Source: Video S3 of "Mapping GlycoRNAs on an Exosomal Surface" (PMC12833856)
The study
The authors label sugars and RNA on the outside of exosomes (small vesicles of endosomal origin) released by keratinocytes, and ask whether these surface molecules matter when macrophages meet the exosomes. They treat exosomes with enzymes that remove N-glycans (PNGase F) or digest RNA (RNase A) and compare them with untreated exosomes.

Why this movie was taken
It belongs to a set of four live-cell confocal movies. Here, exosomes treated with RNase A were labelled with ExoGlow, a fluorescent membrane dye, and incubated with live mouse macrophages (proinflammatory in the companion PNGase F figure); a matching movie uses exosomes without RNase A. Any ExoGlow fluorescence reports exosomes; its display colour is not stated. The cells appear in a grey transmitted-light-type image. Single panel, 300 frames, no printed clock; frame interval unknown. Scale bar 10 µm.

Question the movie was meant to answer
Do RNase A-treated exosomes associate with or enter the macrophages over time, and if so, where and how much?

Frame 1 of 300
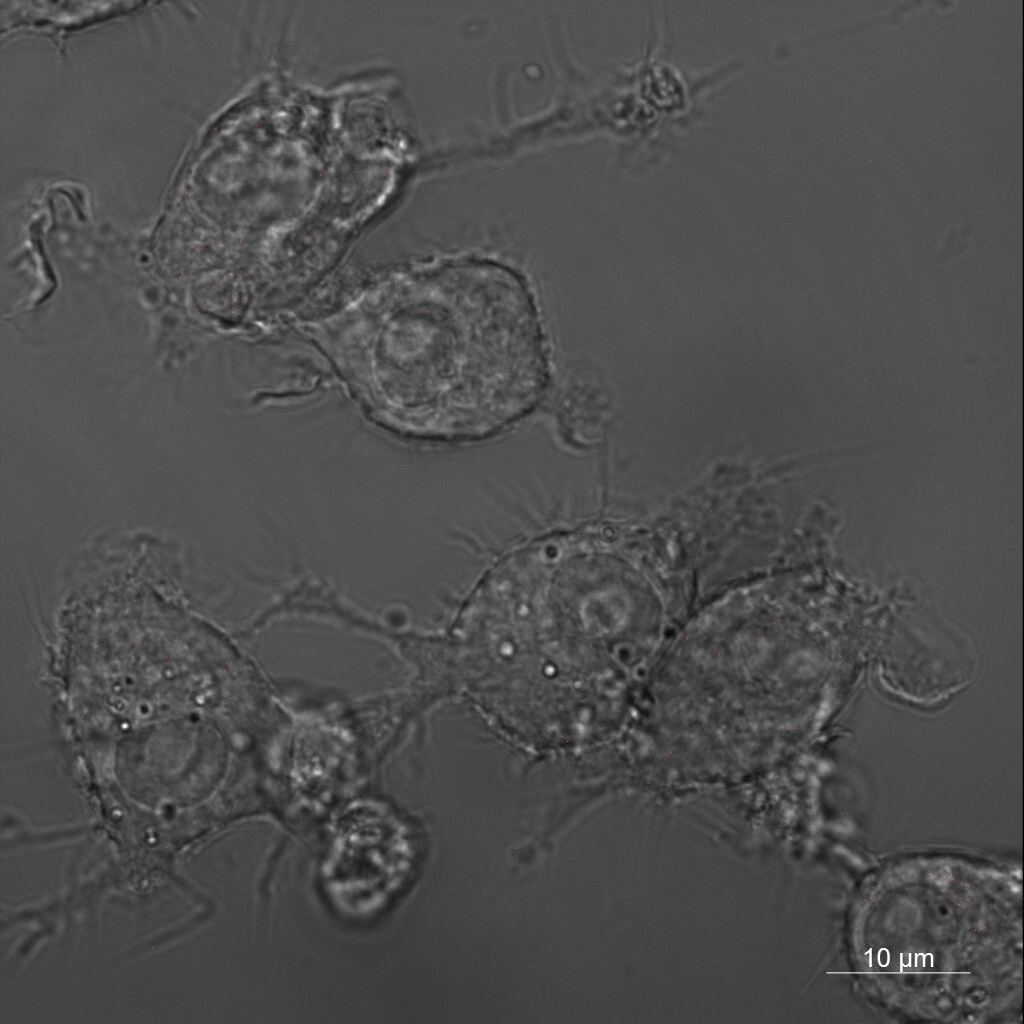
These are live macrophages, phagocytes that sample their surroundings with actin-driven protrusions and internalise what they capture. Exosomes, typically 30-150 nm across, can dock on surface receptors and then be endocytosed, macropinocytosed or, less often, fuse with the membrane. In other work, lectin-type Siglec receptors bind cell surfaces in an RNase-sensitive way, and removing surface RNA weakens monocyte adhesion (PMC13391311). RNase A should trim the accessible RNA from the exosomes, so the movie asks whether macrophages still capture them without it; that needs the untreated match for comparison.

The macrophages look attached and ready to sample: their edges bear fine filopodia, thin sheet-like folds extend from several cells, and long processes link neighbours. Nuclei with nucleoli are clear, and round vesicles, probably endosomes, macropinosomes or lipid droplets, dot the cytoplasm. One small, rounded, highly refractile cell may be detached or dying.

ExoGlow-channel light is faint but already belongs to the cells. Its specks are densest over the granular cytoplasm of the macrophage beside the scale bar and around the basal lobe of the uppermost macrophage, and almost absent from cell-free areas, so detector noise is not the main source. No bright rim outlines any cell. Exosomes captured before the movie began or autofluorescence could both explain this baseline; time since exosome addition is unknown.

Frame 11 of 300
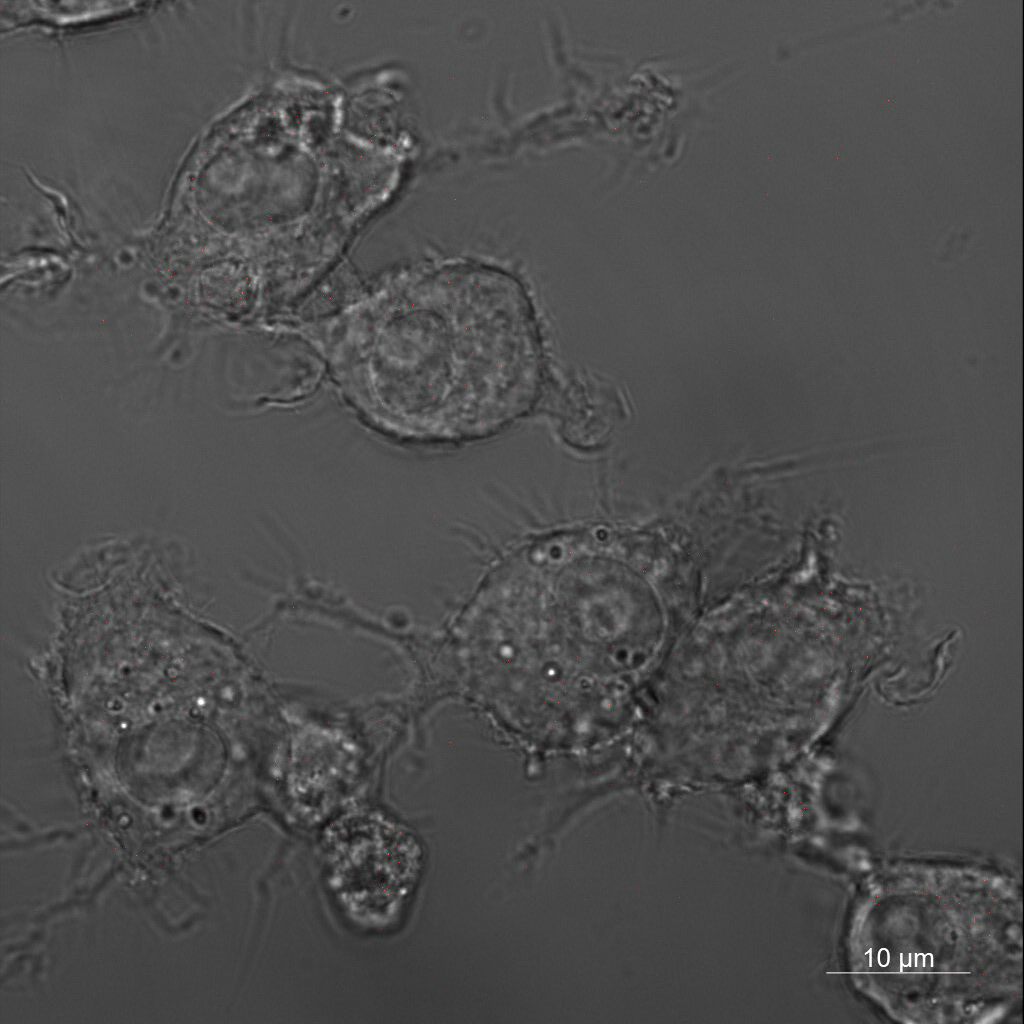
The macrophages are remodelling their cortex while their bodies and nuclei stay put, the behaviour of attached cells sampling their surroundings. The thin sheet beside the right-hand cell of the central pair goes from a broad rounded lamella to a narrow curled fold, and the sheet left of the uppermost macrophage breaks into two folds. Actin turnover probably drives this ruffling. In the uppermost macrophage, a ridge appears beside the round compartment at its base and then fades, while the nuclear outline clears, probably as dorsal folds shift. Ruffles can close into macropinosomes, but no closure is visible here.

ExoGlow has not accumulated. Sparse specks lie mainly over cell bodies, including around that basal compartment, with no growing rim or perinuclear cluster. Weak exosome binding or autofluorescence would both fit, so uptake is not shown.

The small refractile cell stays against its neighbour while its granular interior and outline change, making full detachment less likely; its viability remains unclear.

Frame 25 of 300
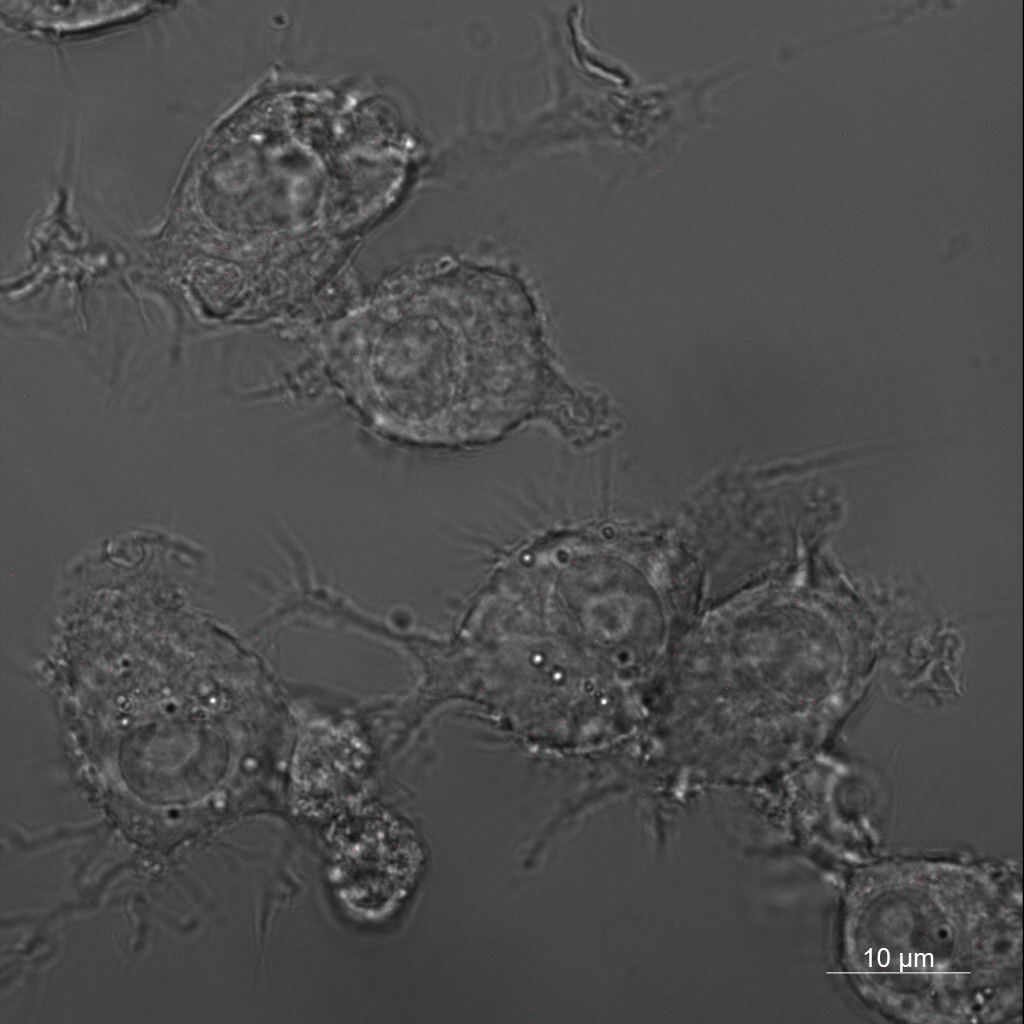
The macrophages keep cycling their sheets between spreading, curling and collapse while their bodies stay anchored. The curled fold beside the right-hand cell of the central pair buckles into several tight folds, then slumps into a lacy, low-contrast patch. At the far end of the uppermost macrophage's long process, a thin sheet first spreads, then rolls into one sharp fold. The lower cell of the upper pair shrinks its bulb-like lamella to a crumpled stub. Branched actin pushing and then disassembling under membrane tension probably drives this. Folding could trap fluid, but no new macropinosome can be traced from a fold.

Refractile vesicles rearrange inside the left central macrophage, probably by transport, although slight focus shifts also change their brightness.

ExoGlow does not accumulate in the macrophages. Individual specks rarely persist, as expected when only a few photons are caught per frame, but they keep falling on the same places: the uppermost cell's basal lobe and the scale-bar macrophage. That repetition means real cell-associated light, from exosome dye or autofluorescence. The small refractile cell brightens about twofold as its granular interior sharpens, so focus probably explains that gain.

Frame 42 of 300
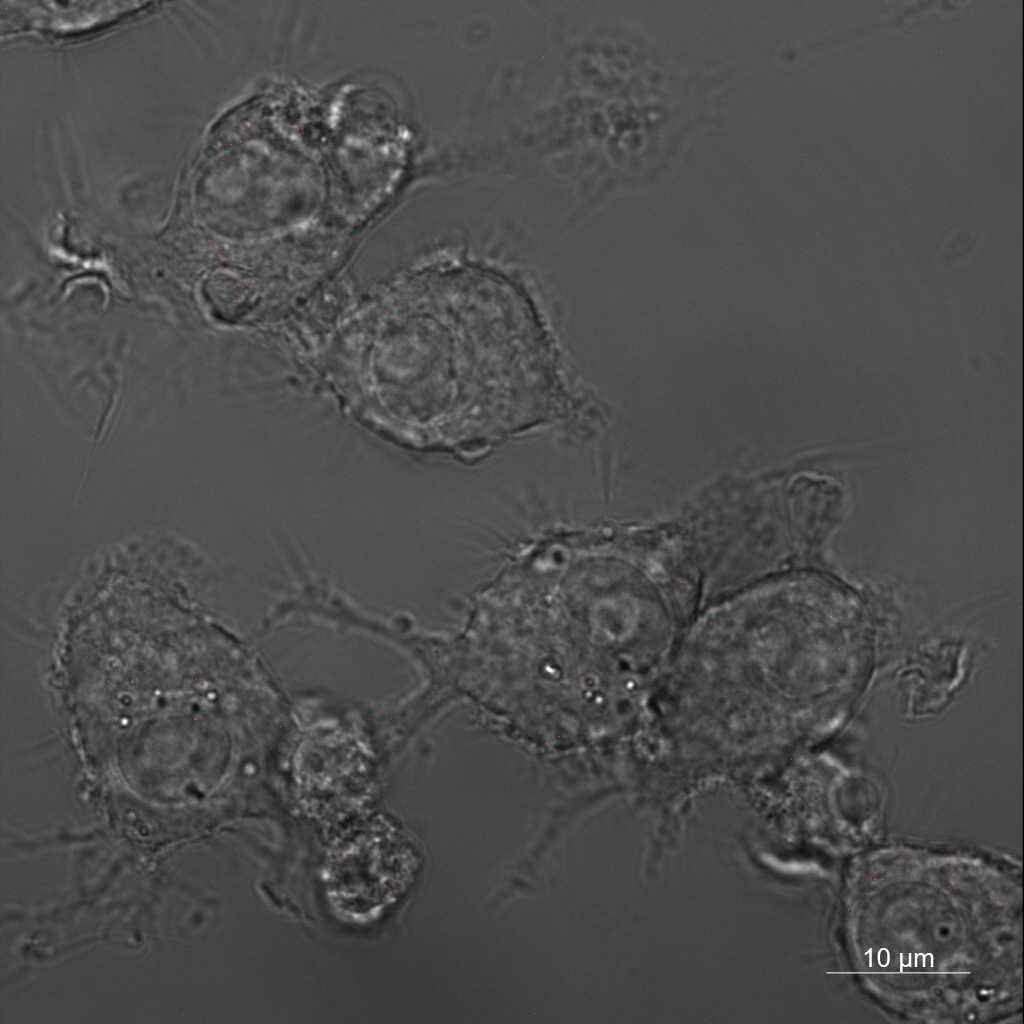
The macrophages keep recycling their peripheral membrane into new ruffles. The right-hand cell of the central pair re-extends its lacy patch as a broad curled fold, then crumples it again, while its spiky upper margin becomes smooth and rounded. Beside the uppermost macrophage, the left-hand sheet gathers into sharp ridges. The fold at the end of that cell's long process persists, then gives way late to a cluster of small round profiles. These could be new macropinosomes, but crumpled membrane would look similar and no cup closure is visible. Local bursts of branched-actin assembly and collapse probably explain why neighbouring sheets are out of phase.

The granular body wedged between the right-hand central and scale-bar macrophages swells on one side into a smooth, rounded dome, and a blurred flap below it sharpens into a bright crescent. The dome could be a bleb of a small rounded cell or a lobe of either neighbour.

ExoGlow shows no net accumulation, so robust capture of RNase A-treated exosomes remains undemonstrated. The weak light stays with the cells, chiefly the scale-bar macrophage, the uppermost cell and the small refractile cell, and is scarce in cell-free areas. Autofluorescence or a little exosome dye would both fit.

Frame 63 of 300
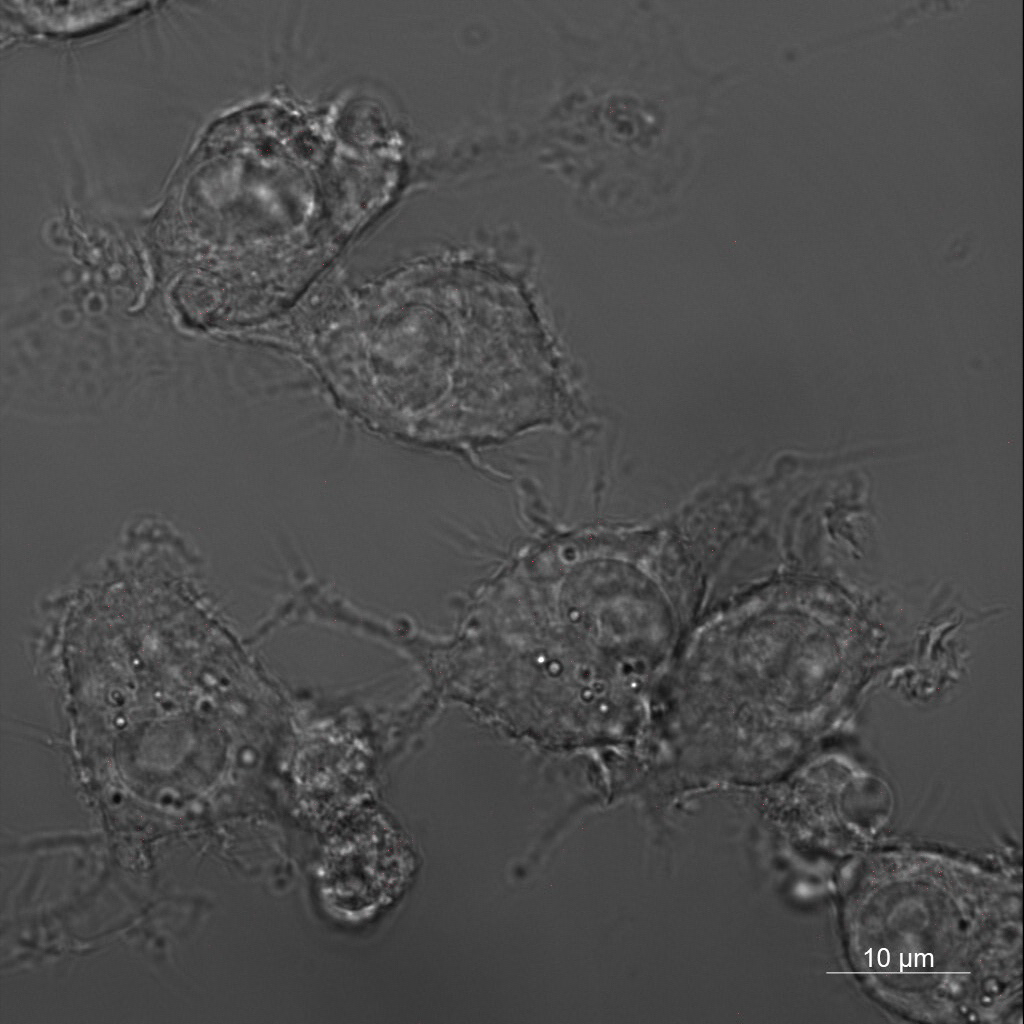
The uppermost macrophage runs a full ruffle cycle on its left side. Its short ridges merge into one long fold, which draws back toward the cell body and then, in the last few frames, breaks into small round profiles beside a short curved remnant. Actin-driven folding followed by quick disassembly probably explains this slow build-up and fast collapse. The profiles could be new macropinosomes, but curled membrane is still possible because no cup is seen sealing. The cluster at the end of this cell's long process persists and tightens around a ring-like profile, which slightly favours vesicles there.

The lower cell of the upper pair raises a fold along its lower margin that becomes a thin, kinked projection toward the left central macrophage. It comes close to another strand at that cell's edge, but a continuous bridge is not clear.

ExoGlow remains sparse over cell bodies and does not build up in these profiles. Active ruffling alone is therefore not producing detectable accumulation of RNase A-treated exosomes.

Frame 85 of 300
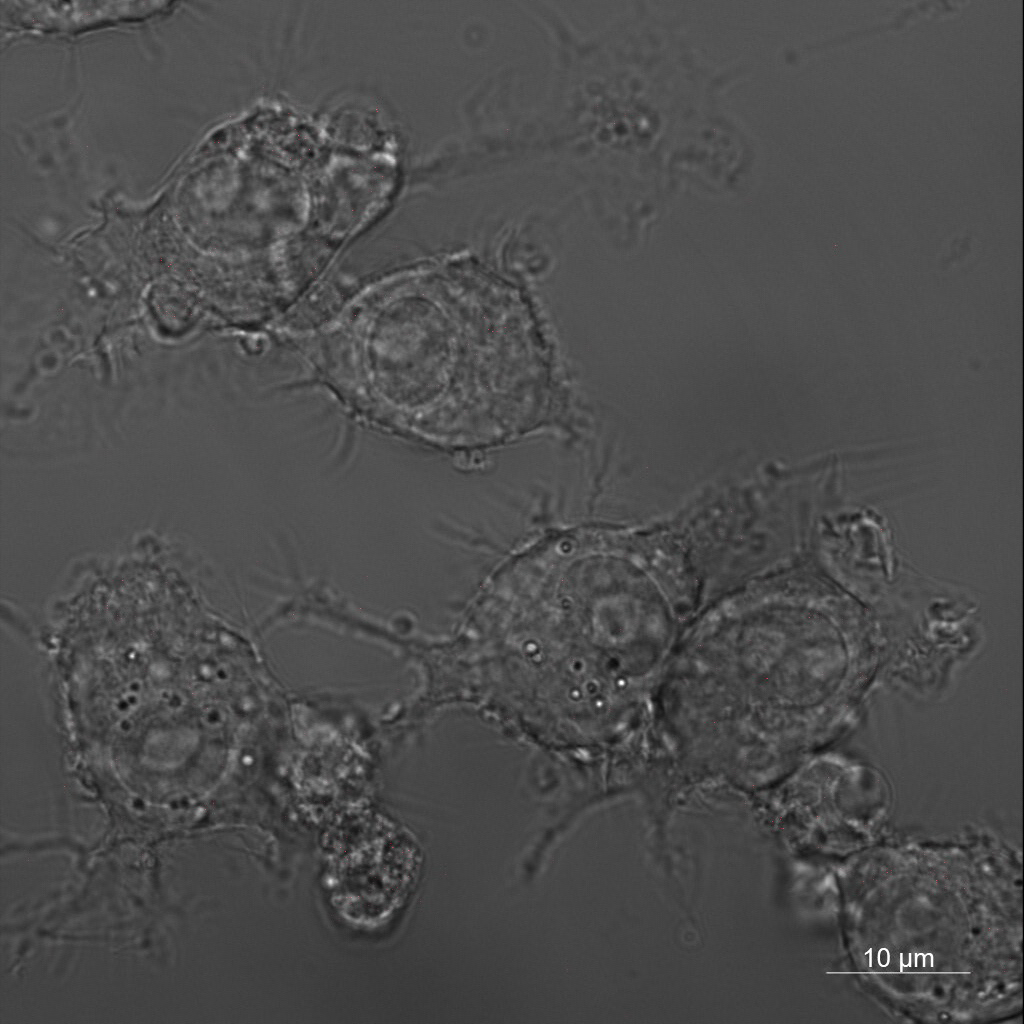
The uppermost macrophage turns a ruffle back into spread membrane. The short remnant on its left side rebuilds into a long fold, erupts into a star of sharp ridges midway, then lies down and thins, leaving a broad sheet with small folds at its margins. Renewed branched-actin assembly, then relaxation of the folds onto the substrate, probably drives this. It shows that ruffles here can re-spread rather than seal. The right-hand central macrophage has two such folds. The lower one bunches early into an almost closed loop that opens again into ragged folds; the upper one unfolds into a bright-edged, cup-like lobe that is still open at the end. Neither leaves a traceable macropinosome.

The round profiles at the end of the uppermost cell's long process persist while a fresh lobed sheet unfolds beside them, which further favours vesicles over folded membrane. The kinked projection from the lower cell of the upper pair withdraws early to a small bulb, so it formed no lasting bridge.

ExoGlow weakens over the macrophages: it falls by nearly half around the uppermost cell's basal lobe and by about a quarter over the scale-bar macrophage. Bleaching, a focus change or loss of dye could each do this. There is no build-up on the re-spread sheet or in those vesicles, so uptake of RNase A-treated exosomes is still not shown.

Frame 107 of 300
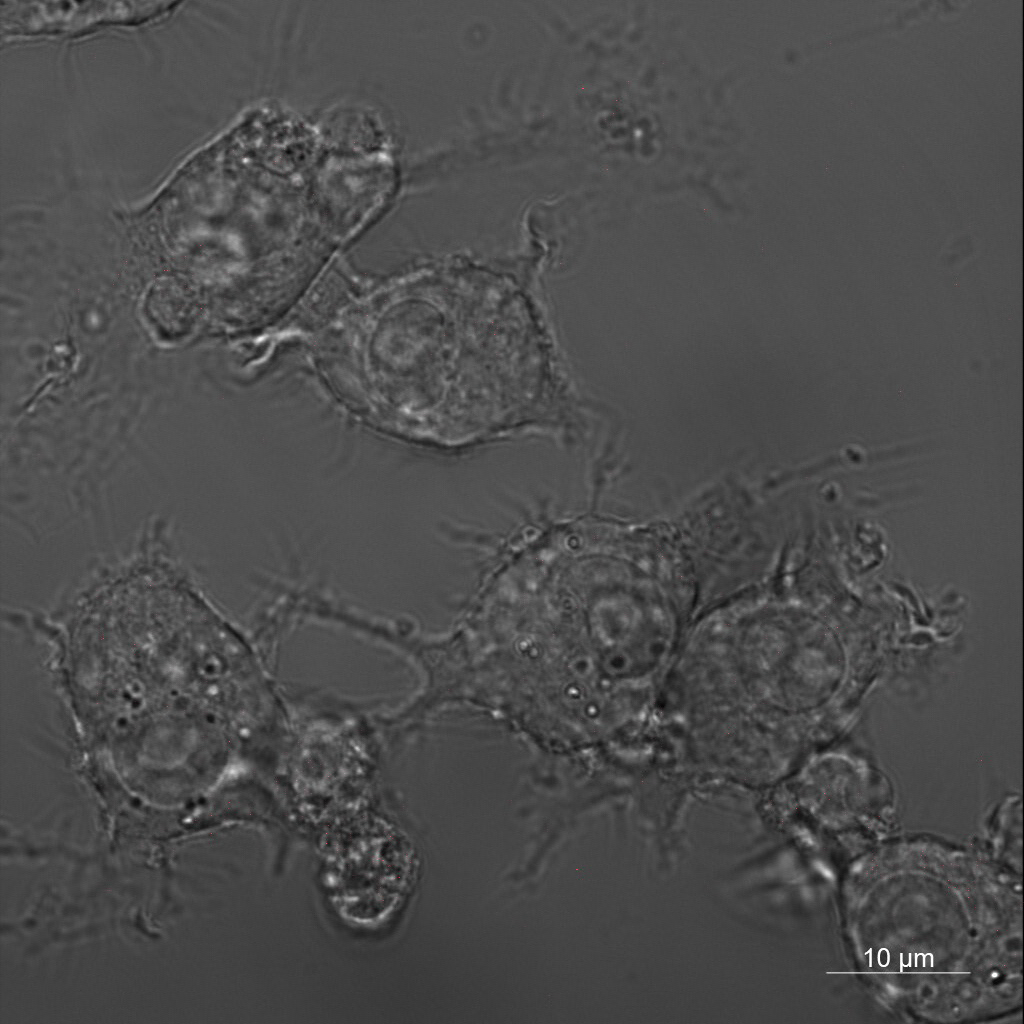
The macrophages keep converting spread lamellae into folds and back, each region on its own cycle. In the right-hand central cell, the lobed sheet facing open space sharpens into a forked ridge, softens midway, then gathers into new branching ridges. Its cup-like neighbour meanwhile narrows and crumples into a small knot, with no macropinosome seen to leave it. Local bursts of branched-actin assembly and disassembly, rather than one cell-wide signal, probably set this timing.

The lower cell of the upper pair raises a sharp fold where it meets the uppermost macrophage, which lasts to the end, and draws out a slender hooked protrusion on its other side. The uppermost cell's left margin smooths as its re-spread sheet thins, leaving one distant fold. Its vesicle-like cluster at the long process persists.

ExoGlow is weaker than at the start but still clearly cell-associated: occasional specks fall off the cells, yet the densest patches remain the small refractile cell, the scale-bar macrophage and the uppermost cell. Continued ruffling still produces no detectable accumulation of RNase A-treated exosomes.

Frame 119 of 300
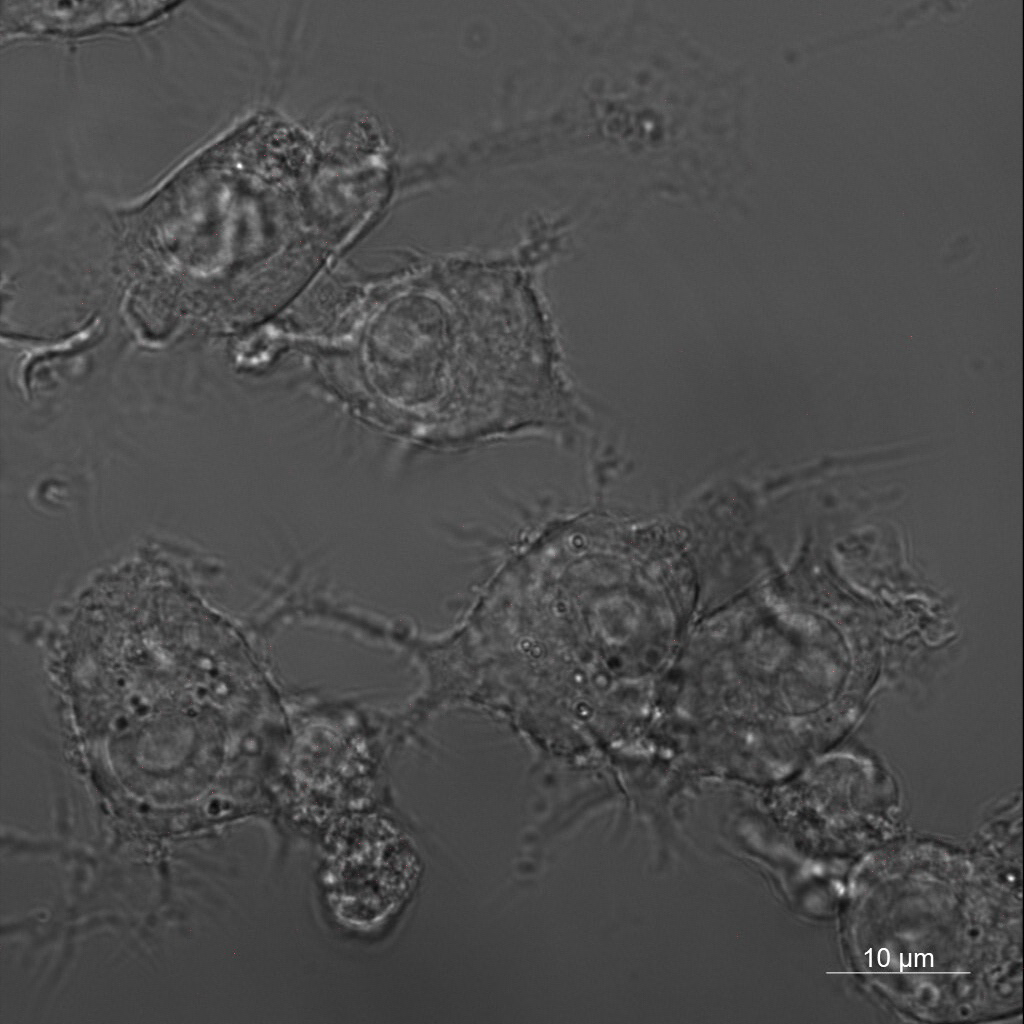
The macrophages' ruffling now reaches over a cell body as well as along its margins. In the right-hand central cell, a short ridge at the upper edge stays put at first, then in the later frames lengthens inward until it overlies the nucleus, probably as a dorsal, actin-supported fold. The same cell's branching ridges facing open space collapse into a lacy sheet and its small knot spreads out, so folding and relaxation occur together in one cell.

The macrophage beside the scale bar lays down a blurred, fan-like protrusion as a lobed sheet with a sharper edge, probably a raised ruffle settling toward the focal plane. The junctional fold of the upper pair's lower cell rounds into a stalked knob, while its hooked protrusion shortens to a tuft. The uppermost cell's basal "compartment" opens into an angular margin, so it was probably a curled lobe rather than an internal vacuole.

ExoGlow remains in isolated specks, with no enrichment on the new folds, so capture of RNase A-treated exosomes is still not shown.

